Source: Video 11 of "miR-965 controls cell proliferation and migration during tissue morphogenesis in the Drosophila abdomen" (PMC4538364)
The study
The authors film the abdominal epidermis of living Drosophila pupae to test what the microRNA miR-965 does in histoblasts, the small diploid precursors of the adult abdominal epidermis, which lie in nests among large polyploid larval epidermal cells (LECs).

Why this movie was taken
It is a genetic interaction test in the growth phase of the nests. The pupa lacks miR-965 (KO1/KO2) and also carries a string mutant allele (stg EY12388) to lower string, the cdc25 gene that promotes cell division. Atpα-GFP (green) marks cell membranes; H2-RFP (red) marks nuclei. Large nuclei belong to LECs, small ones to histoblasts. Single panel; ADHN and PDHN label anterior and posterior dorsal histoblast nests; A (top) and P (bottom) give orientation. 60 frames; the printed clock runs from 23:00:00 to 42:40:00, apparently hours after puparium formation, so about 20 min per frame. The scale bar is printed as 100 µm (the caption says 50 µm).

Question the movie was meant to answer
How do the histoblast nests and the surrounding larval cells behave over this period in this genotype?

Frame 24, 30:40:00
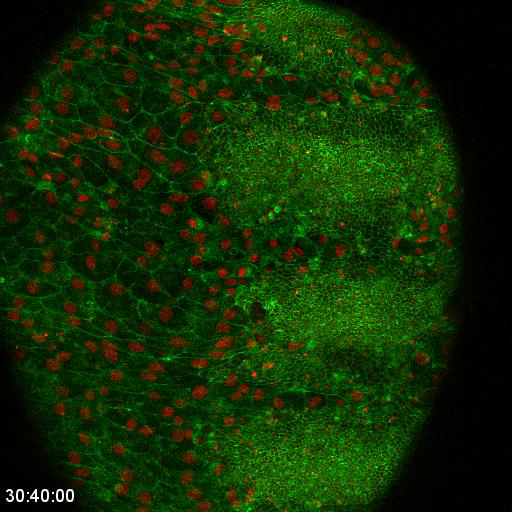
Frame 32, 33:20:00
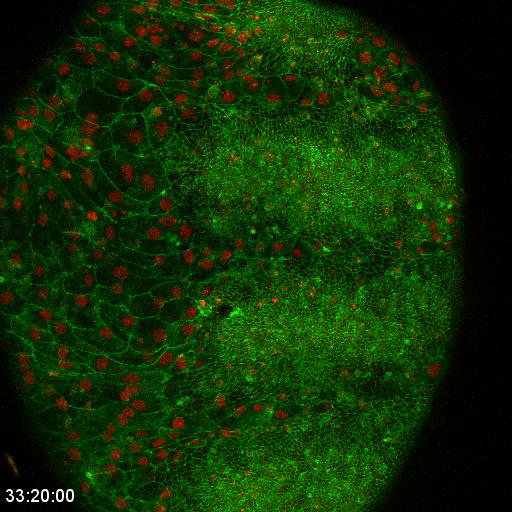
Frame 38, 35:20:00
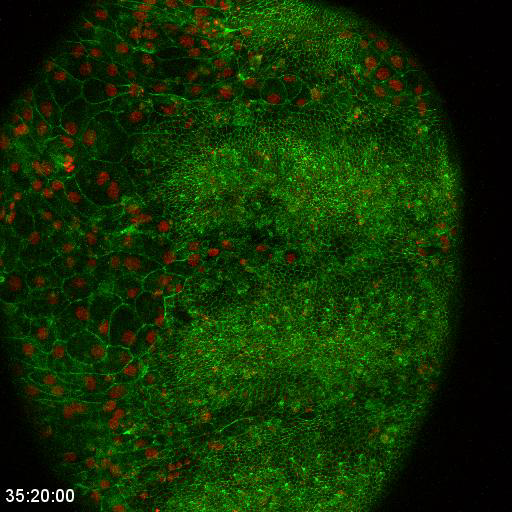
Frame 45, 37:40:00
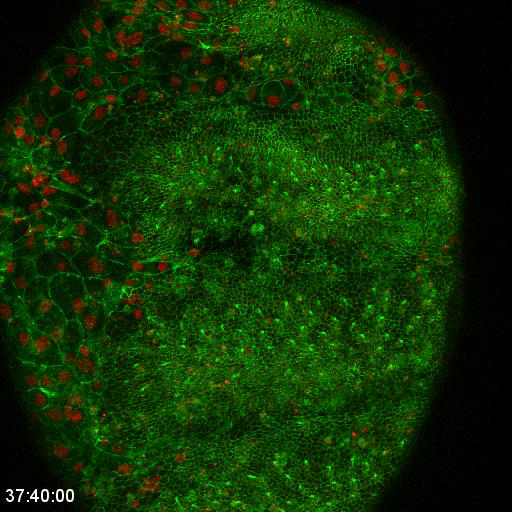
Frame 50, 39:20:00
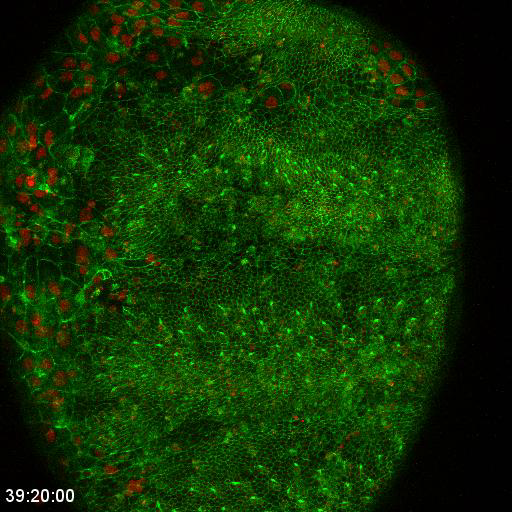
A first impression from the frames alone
A miR-965-null, string-lowered pupa still shows extensive nest fusion, dorsal advance and LEC replacement. Seen: nests fuse, fronts move toward the midline from about 28:20, boundaries close one by one, and most of the imaged flank is small-celled Atpα-GFP mesh by 42:40. From the notes' companion comparison, the miR-965 mutant without the string allele keeps two poorly spread anterior nest pairs at 42:00. Inference: limiting String may restore nest spreading. This is counterintuitive, because lowering a division promoter would be expected to slow growth. Excess String could shorten G2 before cells have grown, or disturb the balance between division and migration. With one animal per genotype this is suggestive only.

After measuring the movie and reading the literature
Lower String, better skin-cell spreading without miR-965
In one filmed fly pupa lacking the small RNA miR-965 and carrying a mutation that lowers the cell-division gene string, 3 of 3 measured groups of adult skin precursors spread and replaced larval skin cells, which is the partial rescue the source paper already reports and plots.

What is missing comes first: one pupa was filmed in this genotype at this stage, String was not measured in it, and I found no plotted spreading speed for the string allele alone. The cause can therefore not be settled from the movie.

When a fly pupa rebuilds its abdomen, small histoblasts spread and replace large larval cells. Without miR-965 this often stalls. The reader saw that a mutant pupa also carrying a string allele spreads well, and suggested that limiting String restores spreading.

The observation holds. In Video 11, 3 of 3 measured fronts move toward the midline. Two trackers give 13 to 21 um/h with the printed bar, agreeing within about 25%. The labelled nest and the one behind merge by about frames 41-50, while larval cells persist in front of the labelled nest. Detected large nuclei fall from 282 to 86, with some late false detections. No frames are repeated or spliced.

In control and rescue, all three measured nests also spread. In the mutant movie two anterior nests stall, but the rear one, 1 of 3, advances at about 9 um/h. With excess String the middle nest stalls, while the anterior nest sends small cells dorsally. So stalling is not uniform, and one well-spread pupa is not diagnostic.

The support for the rescue comes from the paper. It plots 14 string-lowered and 18 mutant nests, p < 0.05 in both segments, with means still below control. These are nests, not animals, and mutant speeds range from about 1 to 18 um/h. Two of two string alleles cut adult defects from 25% to 6-7%, and excess String slows nests. A different reporter marks the string-lowered movie and remains an untested difference, although control and rescue with the other reporter spread.

Mechanism is untested. The authors call the link to migration 'less immediately obvious' and propose hindered larval-cell removal and excess Wingless. Earlier work shows that String starts histoblast division and that early divisions outrun growth, which fits the reader's idea without testing it here.

The paper states the result in its text and caption, shows this pupa in a figure titled rescue of the migration defect, and plots it. The observation is confirmed, the partial rescue is supported at about 0.85, the mechanism is open, and nothing is new.

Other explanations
1. Variable expressivity. For: mutant nest speeds run from about 1 to 18 um/h and 1 of 3 nests in Video 6 reaches about 9 um/h, so the 13-15 um/h of two Video 11 fronts could occur unrescued. Against: the grouped plots and adult penetrance. As sole cause of the paper's difference about 0.08; as a sufficient account of this one movie it cannot be excluded. 2. Reporter or background. For: Videos 5-7 carry esg-GAL4, UAS-GFP, and the speed-plot mutants are the same samples, while Video 11 carries Atpalpha-GFP. Against: control and rescue with esg-GAL4, UAS-GFP spread, and 2 of 2 string alleles reduce adult defects. About 0.1; the matched test, mutant with Atpalpha-GFP and no string allele, was not found. 3. Staging, framing or scale-bar error: affects speeds, not the merging; under 0.05. 4. The string allele speeds spreading in any background: not testable from the movies; about 0.05. 5. Excess Wingless also contributes: supported by wg/+ tests, compatible with the above.

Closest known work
PMC4538364 (source, opened): same pupa, same comparison, same conclusion; nothing is left as new. PMC2672598 (opened): String is necessary and sufficient for the start of histoblast division and early divisions outrun growth; the passages read contain no miR-965 or string-lowering rescue of spreading. PMC3314956, PMC8967408, PMC11472926, PMC8335404 (not opened; abstracts): larval-cell migration, growth and replacement in the same tissue. Nakajima 2011, cited by the source on histoblast cycling and larval-cell death, was not found in one search and not read.

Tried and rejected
First counting script gave no output, redone as a check. First front tracker jumped in many bands, so its 28-38 h slopes are dropped. Second tracker was run as a cross-check: usable in Video 11 and in the stalled mutant nests, lagging in control, starting inside the nest in rescue, wrong in the mutant rear nest before 39 h and in Video 9. An earlier statement of mine that all Video 9 nests stay compact is withdrawn, as is wording that called this 'halving' String or 'almost normal' replacement. Video 10 cannot test spreading.

